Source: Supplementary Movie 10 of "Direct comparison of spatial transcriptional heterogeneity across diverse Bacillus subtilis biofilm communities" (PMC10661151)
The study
The authors grow B. subtilis as swarming colonies, floating pellicles and submerged biofilms in one defined medium, and study gene expression in the different populations by RNA-seq and live confocal imaging. Most work uses NDmed, a non-domesticated strain isolated from a hospital endoscope washer-disinfector.

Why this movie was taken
To place NDmed beside NCIB3610, a strain widely used in biofilm research, in the same synthetic B-medium. Left panel: NCIB3610; right panel: NDmed. Both are labelled with FM4-64 (red), a dye that stains bacterial membranes; it is a general cell label, not a gene reporter. Each panel is a 3D projection (Imaris) of a confocal z-series, shown in a gridded box seen from the side and slightly above. Liquid cultures in this study were static, in microplate wells at 30 °C. Images were taken every hour over 48 h; the clock in each panel runs from 0 to about 47 h 12 min. About 48 of the 96 frames are distinct. The scale bar appears to read 30 µm.

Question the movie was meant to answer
How does each strain occupy the imaged volume over time in this medium, and how do the two compare?

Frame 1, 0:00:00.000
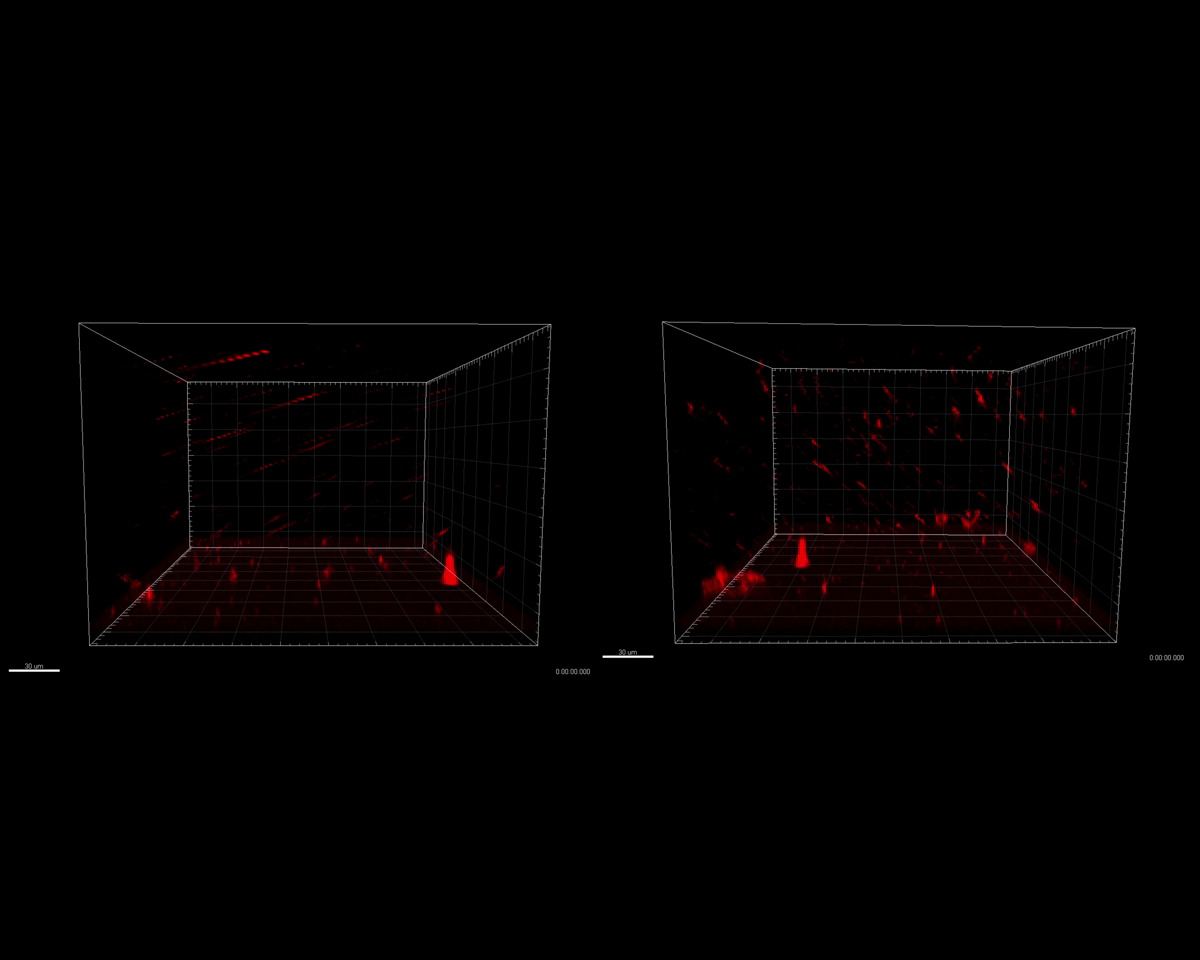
Two undomesticated Bacillus subtilis strains, NCIB3610 and NDmed, are at the start of colonising static liquid above a solid surface. Each rod can swim with flagella, settle and attach, or stop separating after division and grow as chains. In other work, chaining cells switch off motility and secrete a matrix of exopolysaccharide and TasA fibres that binds them into submerged biofilm, while cells that reach the oxygen-rich air interface form a pellicle. FM4-64 stains the membranes of any cell, so it shows where biomass lies but not which genes are on. The experiment asks how fast each strain fills this volume, from the floor or from the liquid, and whether it stays there.

Both populations are now sparse and mostly single cells. A few have reached the floor, with small clusters in NDmed, while others are suspended. The dotted, near-parallel streaks in NCIB3610 are probably cells carried by the liquid while the z-series was collected, each caught in successive slices; independent swimmers would scatter in direction. NDmed's suspended cells leave shorter marks, so they moved less during the scan, which need not be a strain difference. The one intense cone on each floor is probably a stained clump or particle, stretched axially by the optics. Neither strain has a biofilm yet.

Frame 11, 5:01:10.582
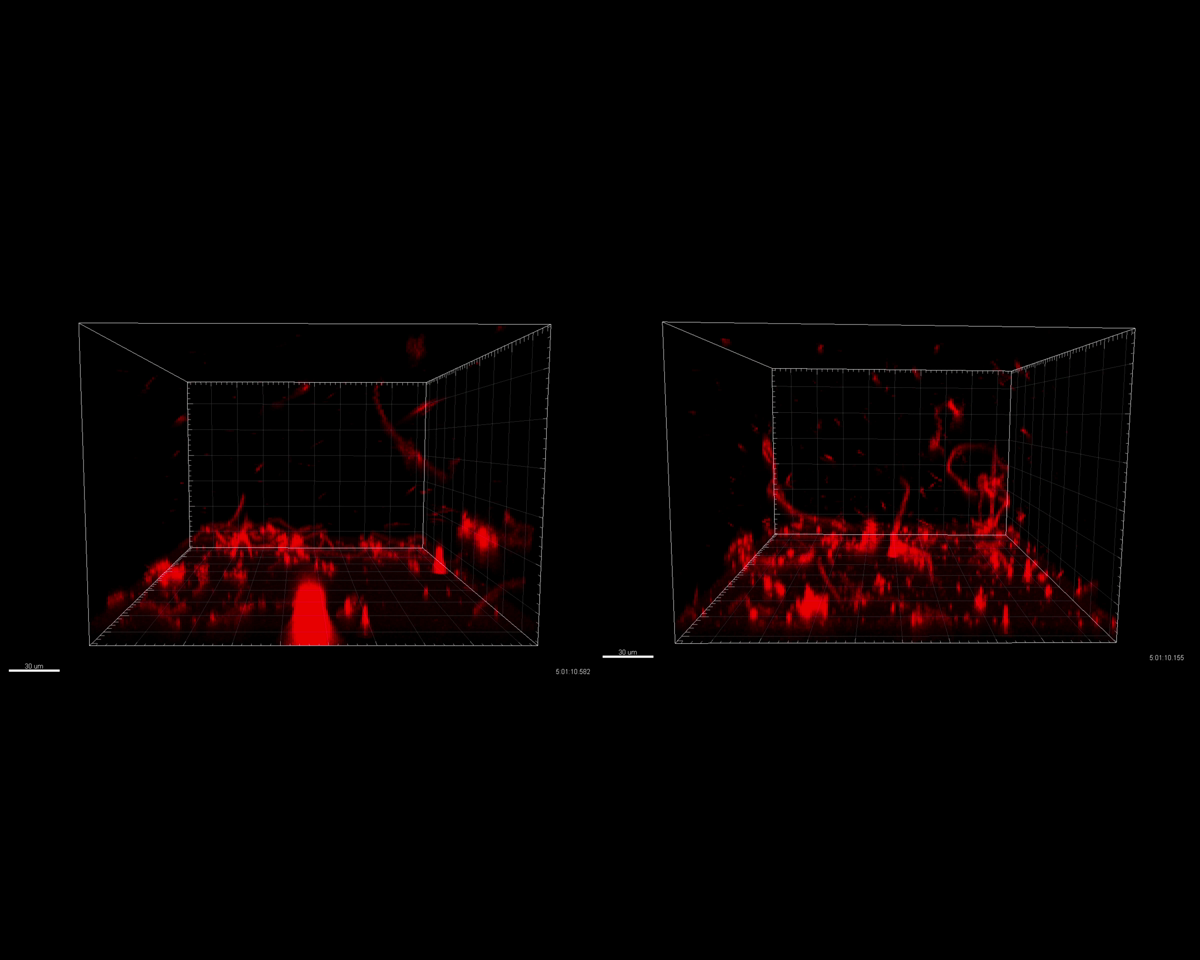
Both strains are moving from scattered single cells to chained, floor-associated growth. Long curved filaments, some tens of micrometres, are probably chains of cells that divided without separating; one hangs in the liquid above NCIB3610 by about 2 h, and NDmed's large loops rise from the floor by about 4 h. In other work, SlrR with SinR represses the autolysins that split sister cells and also flagellin, so chaining and loss of swimming go together. FM4-64 cannot show whether that switch has been thrown here.

Clusters on the floor thicken steadily, most widely in NDmed, while single suspended cells thin out, earlier in NCIB3610, whose drifting streaks are nearly gone by 3 h. Settling and division in place probably both contribute. Chains lodged among the clusters could trap more cells, but neither floor is covered yet.

NCIB3610's large cone enters over the front edge of the volume from 4 h, and in the next hour the attached cells beside it move the same way, by about 10 µm, while NDmed's clusters move as far sideways. The cone is therefore probably an aggregate or particle carried in as the imaged field shifted, and should not be counted as biofilm growth.

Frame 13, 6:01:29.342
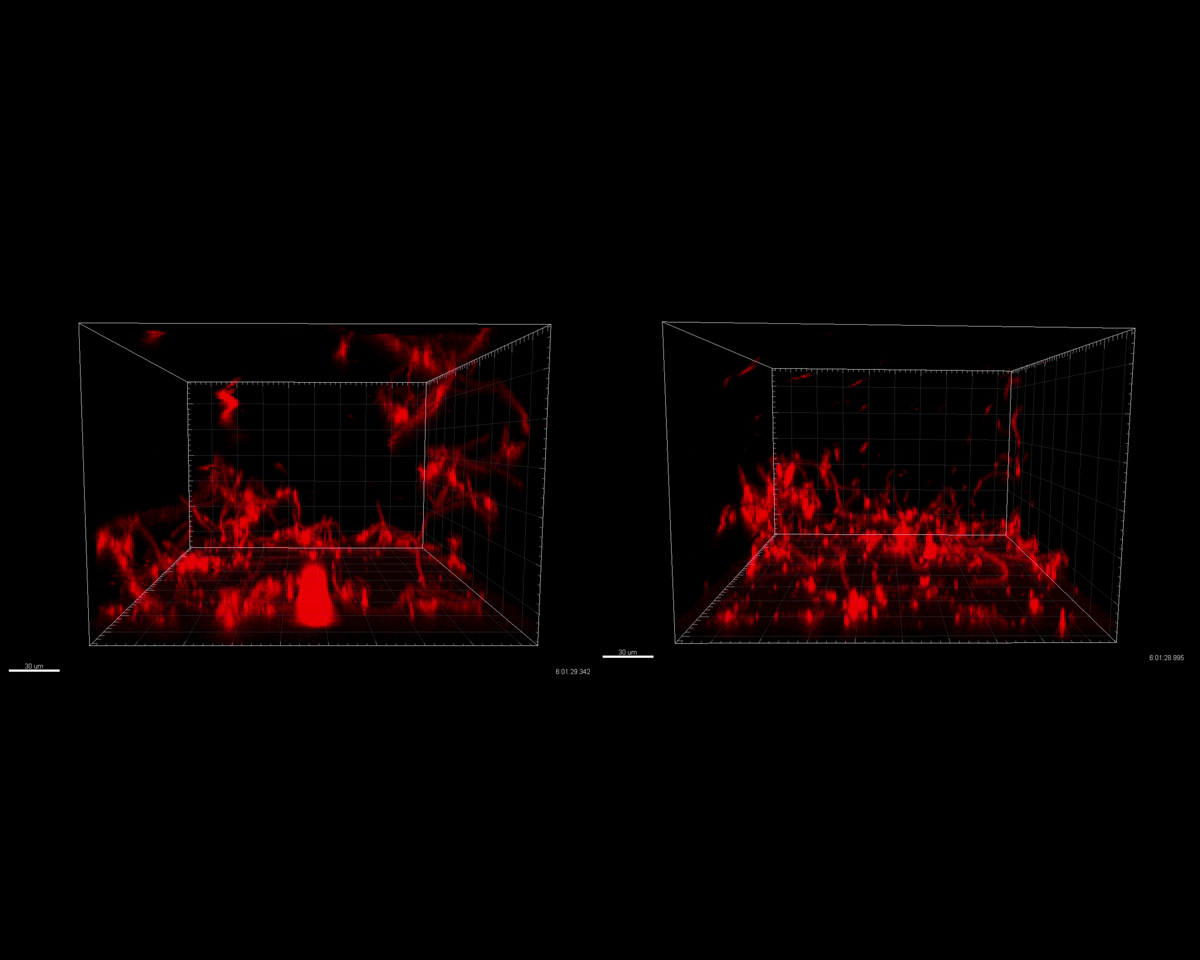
NCIB3610 now extends into the liquid as a network of chains. Where one filament stood above the floor cluster an hour ago, many interlaced strands form an open, arching tangle tens of micrometres tall, and a second mesh hangs high in the liquid on the opposite side. Elongating, dividing chains that stay joined should buckle and entangle, which probably builds part of this scaffold. But an hour allows roughly one doubling, too little for the upper mesh to grow from the few strands there before. The intense cone and the attached clusters beside it have all moved back together by about 25 µm, so the field itself has probably shifted and some of the scaffold was carried in from neighbouring liquid already built.

NDmed stays lower. Its floor clusters move sideways by the same distance in the same hour, as a shared shift of both wells would produce. Its large loops no longer stand in the liquid; some probably left the field with that shift, and one looped chain now lies along the floor, so their loss says little about how firmly they were held. Clusters on the floor persist and one patch toward the back has become taller and denser. Short marks above them show that some single cells remain suspended.

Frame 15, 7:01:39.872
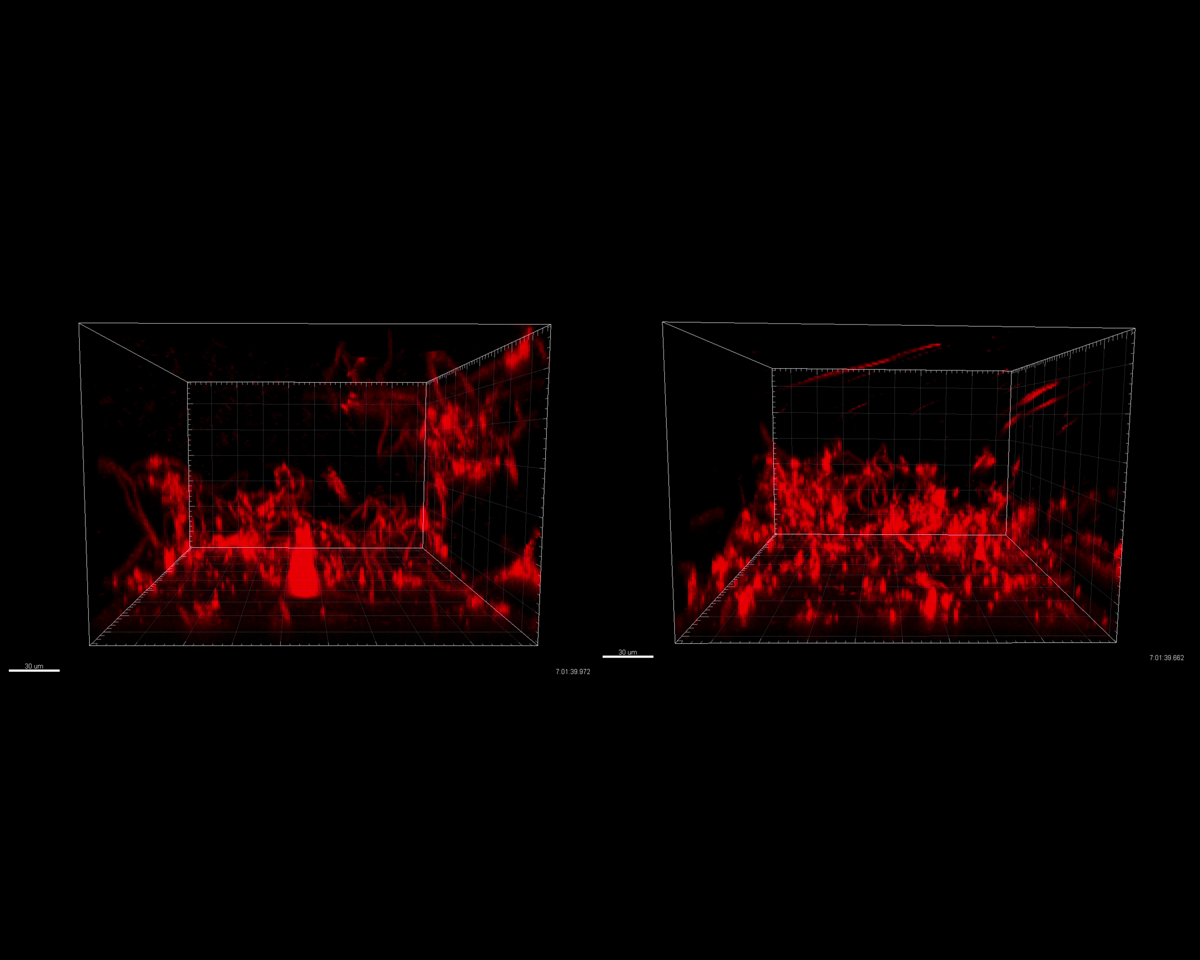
NDmed is closing the gaps between its floor clusters. They now merge into a rough, nearly continuous layer across the middle and back of the floor, with looped chains along its top, while the front is still patchy. Because biomass rose over most of the floor at once, division in place probably contributes much of the gain, with chains and settling cells filling in between; a further sideways shift of about 35 µm brought in the rest from outside. Long parallel streaks now cross the liquid above it, probably suspended cells or short chains carried by flow during the scan, which supports the view that the earlier difference in streak length was not a strain trait.

NCIB3610 builds a more open, taller structure. Its high mesh is denser on the same side, and below it chains bridge upward from the back of the floor. Its floor clusters and the intense cone have moved back by a similar distance in the same hour. The thinner front floor is therefore mostly newly entered ground rather than clusters that let go, and the mesh may be partly a different stretch of scaffold from the one seen an hour ago. NCIB3610's chains are thus patchy over tens of micrometres, dense in one place and nearly absent beside it. Matrix could be binding either structure, but FM4-64 cannot show it.

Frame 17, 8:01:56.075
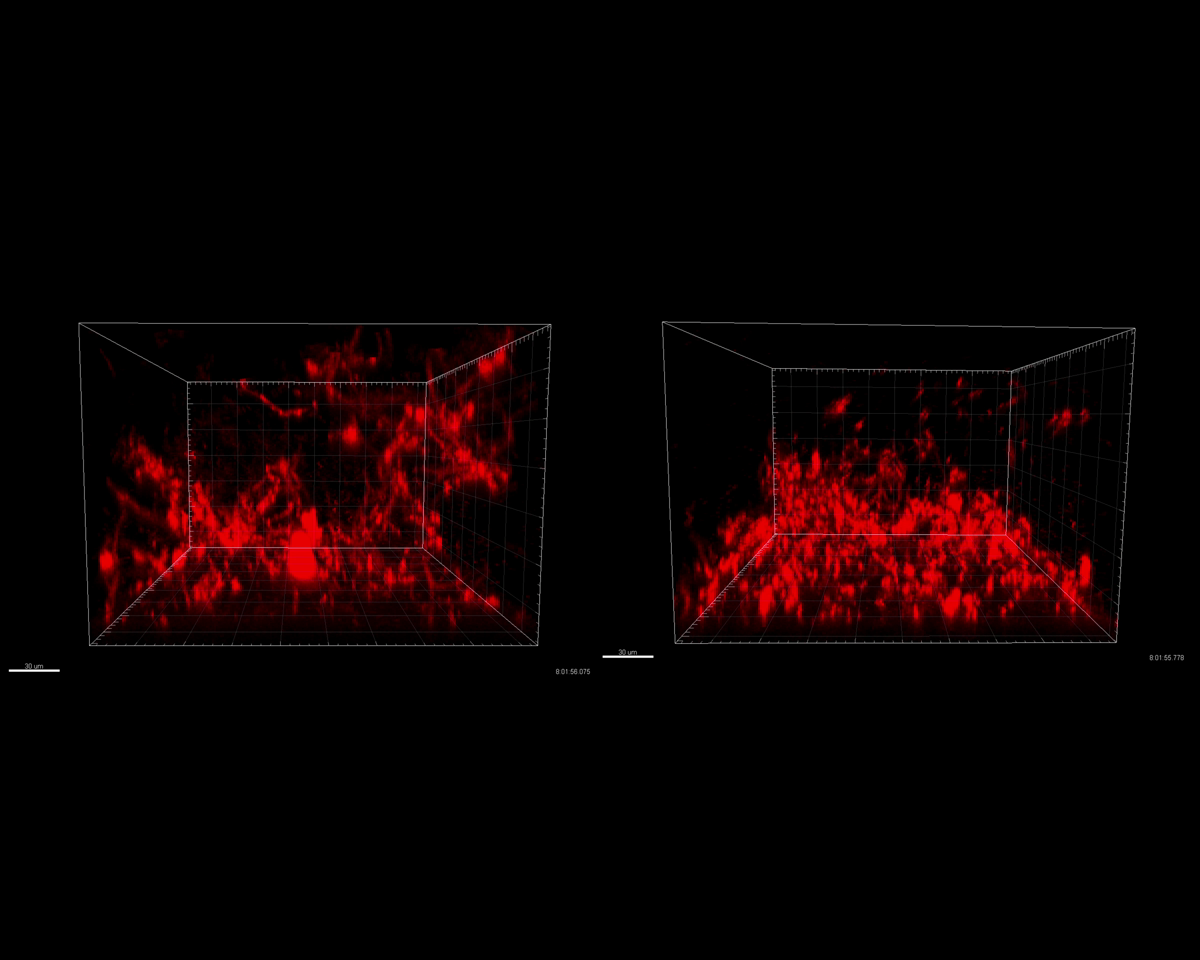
NDmed is consolidating from the floor up. Its cells have filled much of the patchy front, so clusters now cover most of the surface, while the top of the layer has risen little. That pattern fits division within attached clusters plus local settling, rather than chains extending into the liquid. The distinct open loops on top have become a finer, more crowded tangle, probably as chains lengthened, folded and caught other cells. Small clumps hang above it in place of the long streaks. They may be chain fragments shed from the layer or aggregates still settling, and hourly images cannot tell which.

NCIB3610 spreads through the liquid instead. Its high mesh now reaches toward the middle of the volume and slopes down toward the back of the floor, while the front floor stays sparse. Both floors shift by only about 10–15 µm in this hour, so most of the mesh's change of shape is real: its chains are probably entangled yet flexible.

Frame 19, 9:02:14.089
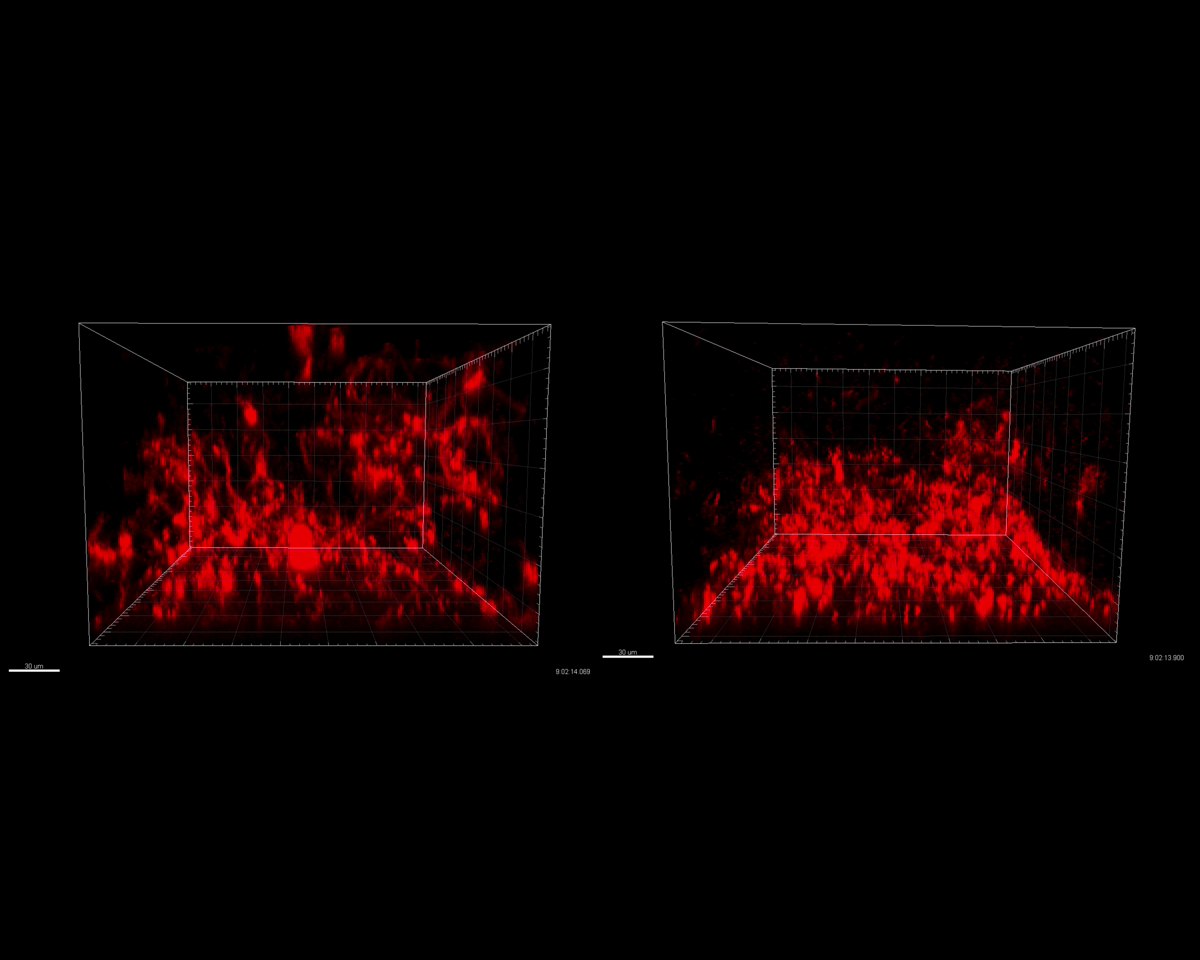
NDmed is thickening into a crowded, more continuous layer, while parts of its surface rise into the liquid. Dense patches now span much of the floor, and the back edge carries taller tufts of cells. Several front clusters keep their spacing but sit about 15 µm to one side, with structures behind them offset the same way. NCIB3610's floor clusters move by a similar distance in the same hour, so a shift of the imaged field is likelier than sliding of the layer, and some of the local gain moved in rather than grew. The higher fill across most of the floor still favours division in place. The larger suspended clumps have mostly given way to fine specks, so they may have settled or left.

NCIB3610 remains an open scaffold. Its high mesh persists but is more clumped, with fewer distinct long strands, probably as chains fold and bundle together. New clumps appear in the upper liquid, too abruptly for local growth alone, so probably arriving from outside the volume. The front floor is still sparse.

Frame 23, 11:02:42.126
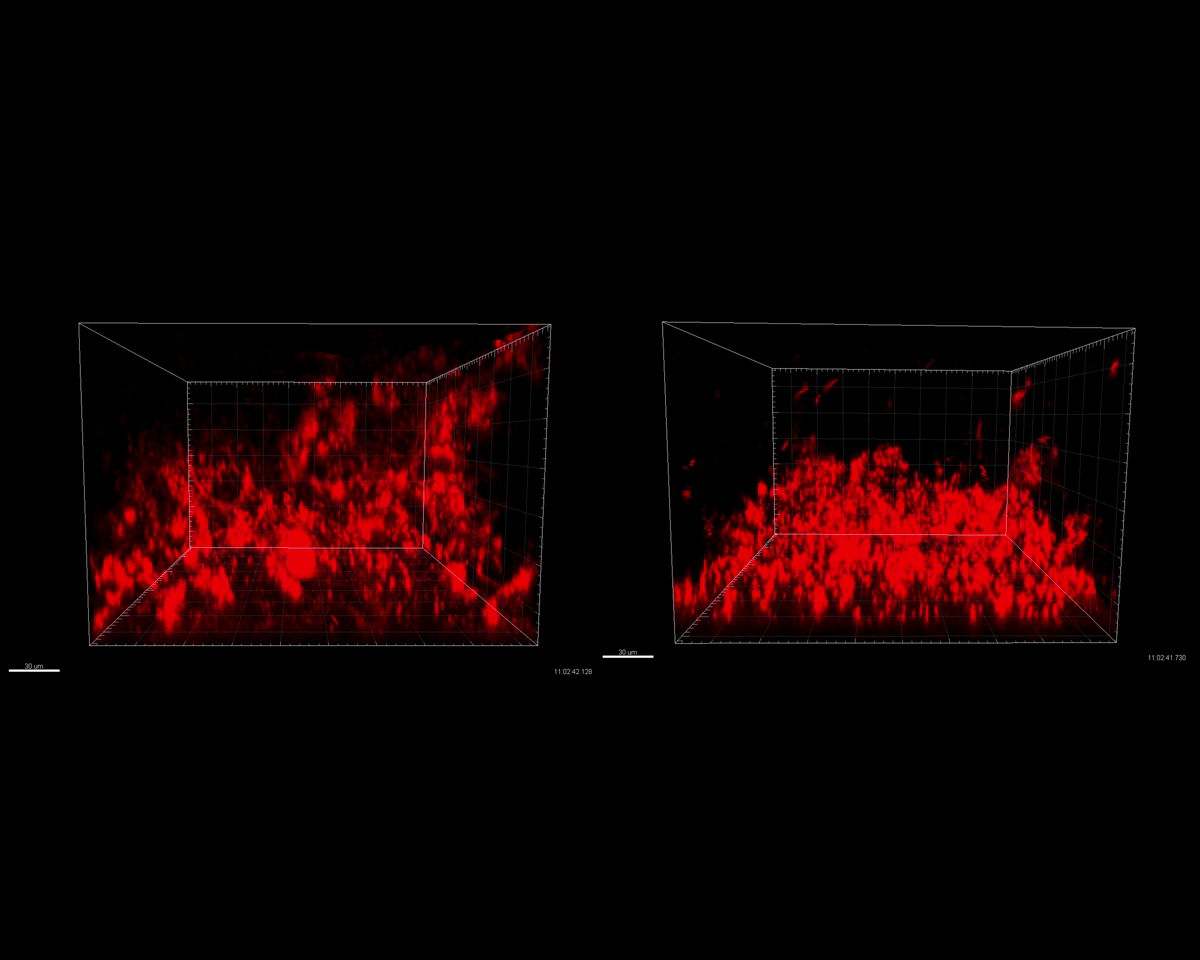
NDmed is packing its layer rather than building it upward. Gaps among its clusters fill over both hours while most of the upper edge stays at a similar height, and the tall tufts toward one back corner sink within the first hour. Front clusters keep their arrangement with only a small shared shift, so division within an attached, coherent layer probably supplies most of the gain. The fine suspended specks are largely gone by 10 h, leaving a few short streaks above. Those cells may have joined the layer or moved up toward oxygen beyond the imaged volume; the stain cannot separate these.

NCIB3610's scaffold still rearranges. Its mesh reaches higher at 10 h, then by 11 h much of its dense part lies lower and merges with growth at the back of the floor, while clumps remain above. Sagging of a loosely supported, growing tangle probably explains this better than new growth filling the gap. Coarser clumps also collect at the front corners, but the floor between them stays sparse.

